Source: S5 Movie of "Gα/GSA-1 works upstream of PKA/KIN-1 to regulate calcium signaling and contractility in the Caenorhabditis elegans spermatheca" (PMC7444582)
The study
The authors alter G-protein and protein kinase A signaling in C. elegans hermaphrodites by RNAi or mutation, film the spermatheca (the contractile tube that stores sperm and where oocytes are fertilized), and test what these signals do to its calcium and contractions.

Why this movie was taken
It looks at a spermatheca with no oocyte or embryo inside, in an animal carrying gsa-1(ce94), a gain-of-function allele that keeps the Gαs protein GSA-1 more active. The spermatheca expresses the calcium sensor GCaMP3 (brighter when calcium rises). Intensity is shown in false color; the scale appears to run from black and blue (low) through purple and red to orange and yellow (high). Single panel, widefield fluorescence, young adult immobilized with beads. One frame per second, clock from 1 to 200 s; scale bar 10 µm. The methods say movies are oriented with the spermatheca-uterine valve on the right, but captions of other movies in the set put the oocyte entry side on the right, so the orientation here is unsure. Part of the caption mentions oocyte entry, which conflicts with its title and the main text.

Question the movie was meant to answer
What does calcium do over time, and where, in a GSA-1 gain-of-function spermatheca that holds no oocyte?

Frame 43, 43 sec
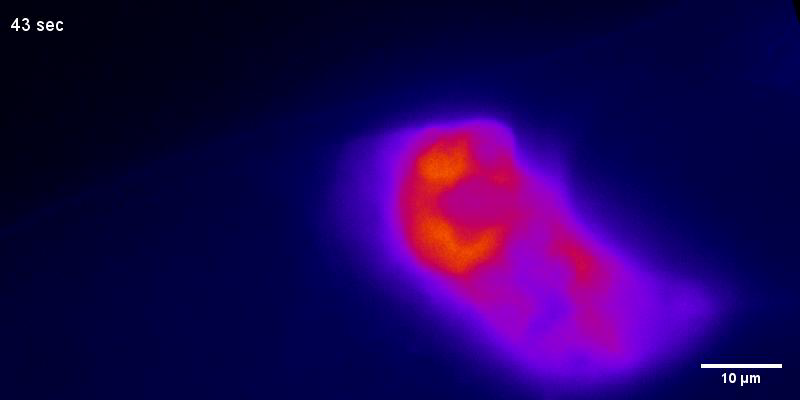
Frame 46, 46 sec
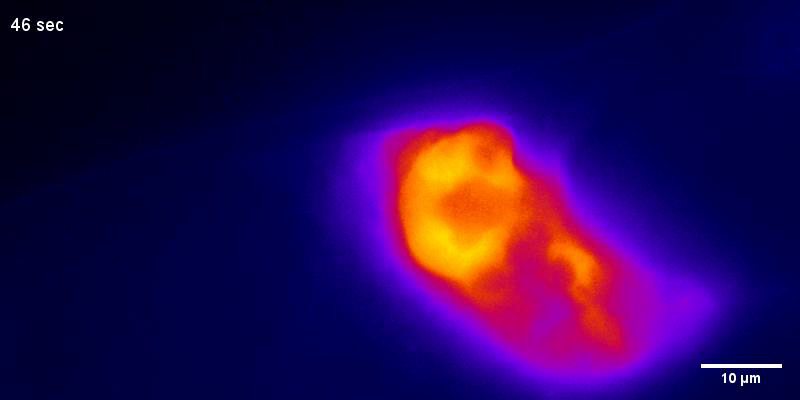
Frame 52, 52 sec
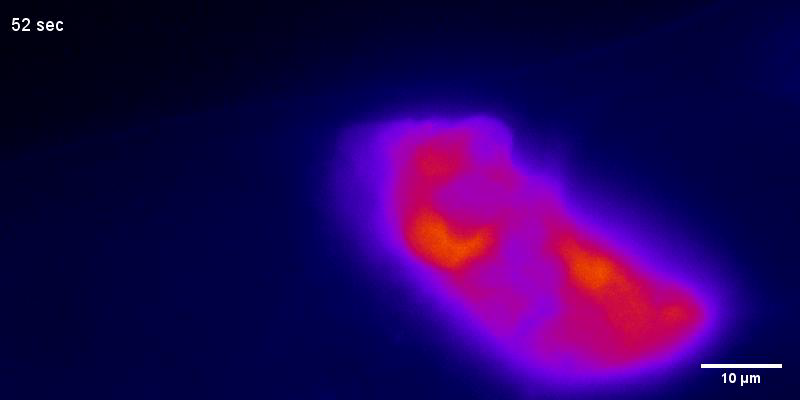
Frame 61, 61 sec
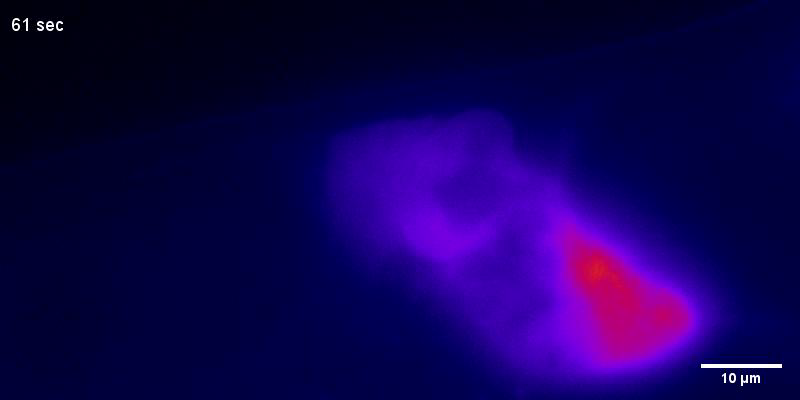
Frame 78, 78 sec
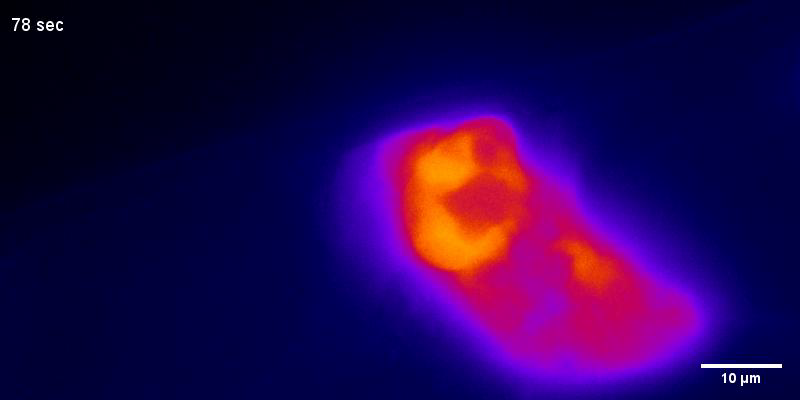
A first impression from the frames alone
A transient's size may set the length of the pause after it. Seen: ranked by GCaMP3 at the bag peak, the fourth transient is weakest (120 s), then the second (46-48 s), the third (80 s), and the fifth is strongest (152-154 s, near the top of the scale). The start-to-start intervals that follow rank the same way: about 32, 35, 40 and more than 55 s. The interval before a transient does not predict its size: the largest follows the shortest wait and the weakest follows the longest completed wait. Inference: larger ER release may leave deeper store depletion, IP3-receptor inactivation or sensor-independent refractoriness, so the cells wait longer. That would explain the final silence without assuming the rhythm failed. With four events and one censored interval, chance is a real alternative, and weak-strong alternation fits the peaks too.

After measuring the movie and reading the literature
Bigger calcium pulses, longer pauses: not established
In one empty worm sperm-storage tube with an overactive G protein, the four complete calcium pulses ranked by size in the same order as the pauses after them, but the pauses before them ranked just as well in reverse and four pulses are too few to establish a rule.

The tests that would decide this could not be run: there is one empty GSA-1(GF) recording, only rendered colour, and no store or receptor manipulation. The tests that could be run on other recordings mostly went against a general rule. 

What is seen is narrow. In one animal, four complete calcium transients have bag amplitudes of 67.8, 86.4, 62.7 and 90.9 units, followed by waits of 33.9, 41.0, 32.6 and more than 53.3 s. Four of four ranks agree in the bag and whole frame, and Fig 3C shows the same peak pattern. Agreement is incomplete in the crescent, where the third transient equals or exceeds the fifth. Those two differ by about 2% in whole-frame signal yet were followed by 41 and over 53 s. Integrated calcium ranks less well (rho 0.8 bag, 0.2 crescent). The tissue shifted at the fifth transient, and a few hundred pixels were close to the top of the colour scale, so clipping is not excluded.

The first reader said the preceding wait does not predict size. The three completed waits in fact rank perfectly inversely with the next pulse. Short wait, large pulse and long wait form one linked sequence, so cause and consequence cannot be separated. Chance agreement is 1/6 to 1/24 before choices of measure.

Elsewhere, 0 of 2 scorable movies repeat the next-interval relation (S4 -0.32, S1 +0.22, neither significant), and the empty kin-2(RNAi) trace in Fig 3D gives +0.31, also not significant. That trace's amplitude over trough even rises with the preceding wait (+0.83, six points), opposite to this movie. In S5 Fig, seven eye-read segments from five occupied GSA-1(GF) animals give a positive next-interval sign in five of seven but significance alone in one; another is -0.95. The pooled r is 0.22 raw (p 0.08) and 0.27 detrended (p 0.035). The preceding-interval effect is as strong (-0.29, p 0.027). One GSA-1(GF) trace falls silent after an ordinary pulse, so silence need not follow a large discharge.

The source paper plots the trace; in the passages read it does not test the relation. The nearest opened study, in HEK293 cells, finds mostly weak and sometimes negative links between an interval and the next amplitude. Store depletion and receptor inactivation are inferences; simple depletion would predict larger pulses after longer waits, the reverse of what is seen here. The ranking is mostly there; its meaning cannot be told from this recording.

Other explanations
1. Chance with 4 events and one censored wait (about 40%). For: 1/6 to 1/24 before multiple choices; T3/T5 tie; no repetition in 2 of 2 scorable movies. Against: weak pooled trend in S5 traces.

2. Alternation, bursting, or a short wait favouring a larger next pulse (about 25%). For: preceding-interval rho -1 on 3 waits; negative in 6 of 7 S5 segments; small-then-tall pulses before pauses in some S5 traces. Against: significant alone in only 1 of 7; a linked sequence cannot separate cause from consequence.

3. Size-dependent recovery, such as store depletion or IP3-receptor inactivation (about 20%). For: 4 of 4 peak ranks in bag and whole frame; next-interval rho positive in 5 of 7 S5 segments. Against: area ranks worse (0.2 in crescent); T3/T5 tie; larger pulses follow shorter, not longer, waits, which simple depletion would not predict; GF16b -0.95; S4 negative, S1 and kin-2 not significant.

4. Final silence from loss of drive or end of a bout (about 10%; may coexist). For: a GSA-1(GF) trace in S5 Fig falls silent for about 290 s after an ordinary pulse; tissue shift at T5. Against: only 53 s recorded after T5 began.

5. Display, focus, motion or clipping artefact (about 5% for the whole pattern, more for the T3/T5 order). For: tissue shift and near-white pixels at T5. Against: Fig 3C, the authors' average-intensity plot, shows the same small-large pattern; the intervals do not depend on amplitude scaling.

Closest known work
Nearest: PMC12373179 (opened by passages). IP3-induced calcium spiking in HEK293 cells, with ER depletion as feedback; correlates an interspike interval with the SUBSEQUENT amplitude. Most correlations are weak, some negative and unexplained. Same: amplitude-interval memory in IP3-driven spikes; the inverse preceding-interval pattern here resembles its negative cases. Differs: other direction of pairing for the finding's main claim, cultured cells, many spike trains. Left as new: only the suggestion of such a link in a spermatheca, in one animal.

PMC3650001 (opened by passages): IP3-dependent spermathecal oscillations; itr-1(sa73ts) lengthens the time between pulses, and the authors suggest successive releases may grow as ITR-1 becomes more activated. No amplitude-interval test in the passages returned.

PMC7444582 (source, opened): plots the trace without testing the relation in what I read.

PMC3563653 (search a check, not opened): abstract on cardiac calcium alternans and ryanodine-receptor refractoriness; different channel and a paced rhythm.

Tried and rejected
- Phase-correlation registration returned zero shift everywhere although template matching found the T5 shift; discarded.
- Valve 10-20% onset times failed (shoulders, drift); not used.
- My earlier statement that no pixel reached 250 was not a valid saturation test, because the inverted colour scale cannot separate values above 248; corrected.
- T1 as a fifth event: start precedes the movie, decay unusually fast; rejected.
- Fig 3D kin-2(RNAi) amplitude over trough: next -0.3; preceding +0.83 (p 0.04, 6 points), the opposite sign to this movie. Transients overlap and it is one of several measures, but it counts against a general inverse preceding rule.
- S4 whole movie: next -0.66, preceding -0.68, driven by falling amplitude and slowing; early part raw next -0.32, preceding -0.67 (p 0.02); detrended -0.25 and -0.50 (n.s.).
- Published curves could not be loaded as data; S5 and Fig 3D values are eye-read.

